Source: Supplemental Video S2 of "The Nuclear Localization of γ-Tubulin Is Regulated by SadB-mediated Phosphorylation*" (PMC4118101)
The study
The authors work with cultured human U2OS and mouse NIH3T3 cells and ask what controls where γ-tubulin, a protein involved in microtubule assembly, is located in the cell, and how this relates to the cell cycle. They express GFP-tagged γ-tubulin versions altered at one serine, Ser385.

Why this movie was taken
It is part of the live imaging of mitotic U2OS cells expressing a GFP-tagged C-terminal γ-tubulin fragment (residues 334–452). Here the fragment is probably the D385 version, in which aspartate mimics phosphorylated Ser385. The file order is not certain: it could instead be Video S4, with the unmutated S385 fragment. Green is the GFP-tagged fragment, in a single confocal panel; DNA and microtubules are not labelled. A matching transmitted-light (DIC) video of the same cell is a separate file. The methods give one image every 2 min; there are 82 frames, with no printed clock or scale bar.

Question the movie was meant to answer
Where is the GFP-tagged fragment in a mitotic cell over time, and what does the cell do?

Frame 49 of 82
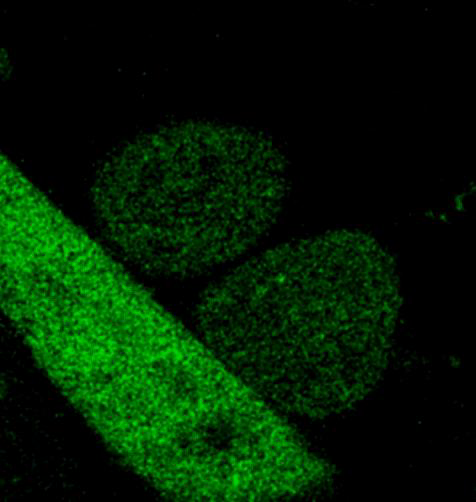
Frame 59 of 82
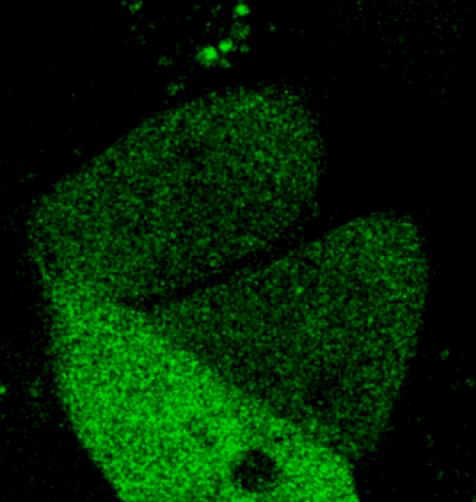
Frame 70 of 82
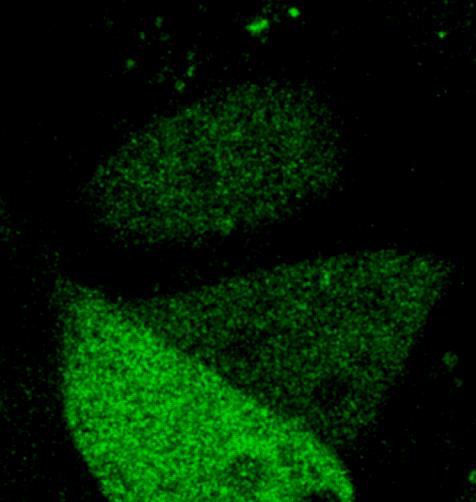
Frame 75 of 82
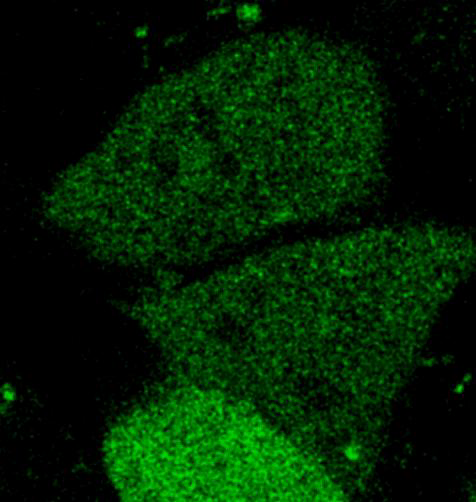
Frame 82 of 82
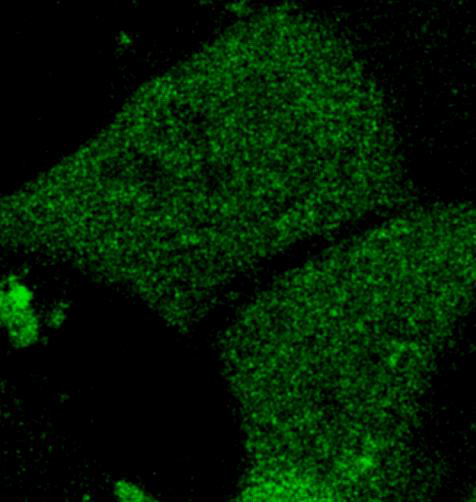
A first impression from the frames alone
The probable D385 fragment equalises across the nucleus instead of being cytosolic, perhaps also in the brighter neighbour. The upper daughter's nucleoplasm stays as bright as its cytoplasm, and only small nucleolus-like patches are darker (clearest at frames 75-82). The left-hand cell expresses much more fragment and did not divide in view, yet it also shows no nuclear rim or nuclear step. If its fainter dark area is a nucleolus, it has the same even distribution, so neither low expression nor recent mitosis would explain it. A roughly 40 kDa fusion (GFP plus about 119 residues) is near the size that can slowly diffuse through nuclear pores. Phosphomimicry may therefore remove retention or active import while passive passage continues.

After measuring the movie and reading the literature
Tagged tubulin fragment fills nucleus and cytoplasm evenly
In one dividing cell carrying the probable D385 γ-tubulin fragment, a daughter's nucleus is about as bright as its cytoplasm (ratio 0.8 to 1.05), whereas in the one matching cell with the unmutated fragment the nuclei are brighter than clear cytoplasm.

What could not be tested comes first: no z-stack, no FRAP, no free-GFP movie, and one dividing cell per construct. The distribution is seen; its cause is not.

The distribution is real in 1 of 1 D385 daughters whose nucleus DIC resolves. The paired DIC movie shows its envelope and nucleoli after a focus change at frame 72-73, and the dark green patches coincide with the DIC nucleoli after a small shift. Masks drawn from the envelope give nucleus/cytoplasm 1.01 in six frames of that cell, with nucleoli at 0.60-0.70 of nucleoplasm; unshifted nucleolar masks give about 0.67-0.76. Hand discs gave lower ratios, 0.78-0.92, so a mild deficit is possible. The sister agrees, 0.93-1.00, with a weaker outline. In the bright neighbour the faint patch fits a nucleolus, but no nuclear border is resolved, so it is not counted. Frames 61-72 lie in another focal plane.

Dim nucleoli argue against out-of-focus cytoplasm as the main source, because blur would veil nucleoli and nucleoplasm alike.

In the one S385 cell pair, at a similar time after anaphase, nuclei exceed clear cytosol by 1.6-2.3 with the disc method that gave 0.78-0.92 in D385. Contaminated automatic masks gave 1.14-1.36, so the direction is firmer than the size. S385 also shows mitochondria-like tubules not seen in D385.

The interpretation is partly supported. An even, nucleolus-poor pattern is what a small soluble unbound GFP protein does (established knowledge); the fusion is expected at 43.2 kDa and D385 binds no GCP2 or alpha-tubulin. But 'instead of being cytosolic' probably misreads the legend, where the word separates this cell from those with D385 on mitotic chromatin, which do not divide. And removal of import or retention by phosphomimicry runs against the paper, where fixed-cell D385 is mostly nuclear. Ordinary reasons for the mismatch remain: a selected unbound class; loss of soluble protein on fixation (inference); or free GFP, since antibodies missed D385 except for a weak 60 kDa band after immunoprecipitation.

I found no published nuclear/cytoplasmic ratio for this fragment in the source passages or in six searches. I score it as a new case of a known kind. Ratios in many live D385, S385 and free-GFP cells with a DNA stain, then the same cells fixed, would decide it.

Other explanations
1) Free GFP or a GFP-only cleavage product (about 25%; a version of the best explanation that imaging cannot separate). For: pattern expected of free GFP; neither anti-GFP nor anti-γ-tubulin detected D385-Cγ by staining or ordinary blot. Against: a weak 60 kDa band after GFP immunoprecipitation; no free-GFP band obvious in the D385 lanes of Fig 7C, though those lanes are almost blank.
2) Selection (about 40% as the reason this cell differs from the figures; compatible with the others): only cells with non-chromatin-bound D385 divide, and the legend calls this cell 'cytosolic'.
3) Out-of-focus cytoplasm supplies the nuclear signal (about 7%). For: single slices, nucleoli are not black. Against: blur should veil nucleoli and nucleoplasm alike, yet nucleoli are 0.60-0.76 of nucleoplasm. No z-stack exists, so part of the signal may still be blur.
4) Delayed import in early G1 (about 15%). For: S385 at frame 40 is nearer 1 (0.92-1.14). Against: by discs S385 is enriched from frames 50-55, 76-86 min after anaphase at 2 min/frame. Pace may differ between single cells.
5) Autofluorescence or display scaling (about 3%): DIC-visible untransfected cells are black; negligible clipping in the nuclear mask.

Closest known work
Nearest opened: PMC4118101 (source). Same constructs; fixed-cell D385 is mostly nuclear, while this live cell is even. What is left as new is only that measured mismatch in one cell. PMC8219688 (opened, keyword passages): γ-tubulin and nuclear PCNA; says 36 kDa PCNA is predicted to diffuse into nuclei, citing Timney 2016; no D385 result in the passages returned. PMC5945921 (not opened, abstract): C-terminal GFP-γ-tubulin (334-449) makes cytosolic structures seen live but not preserved by fixation; relevant to live/fixed mismatch. PMC9437005, PMC4764519 (not opened, abstracts): passive passage through nuclear pores in general. Six searches gave no report of D385-Cγ nuclear equilibration; they match open-access titles and abstracts only.

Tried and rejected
Registration over +/-30 px ran nucleoli off the cell and cytoplasm masks merged cells (N/C 0.72-1.07): replaced by +/-16 px and a single-cell mask. Automatic S385 masks gave only 1.14-1.36; they included the other nucleus and glow from the bright cell, which biases them low, but they show that the S385 size is uncertain. First S385 discs gave 0.92, 1.52, 2.07, 1.46, 1.94 and 3.29 (the frame-67 value has a disc off the cell and is not used). In a check one frame-67 cytosol disc (106) probably touched nucleus and several discs were rejected automatically. Disc positions were chosen by eye. Frames 61-72 rejected because of focal plane.

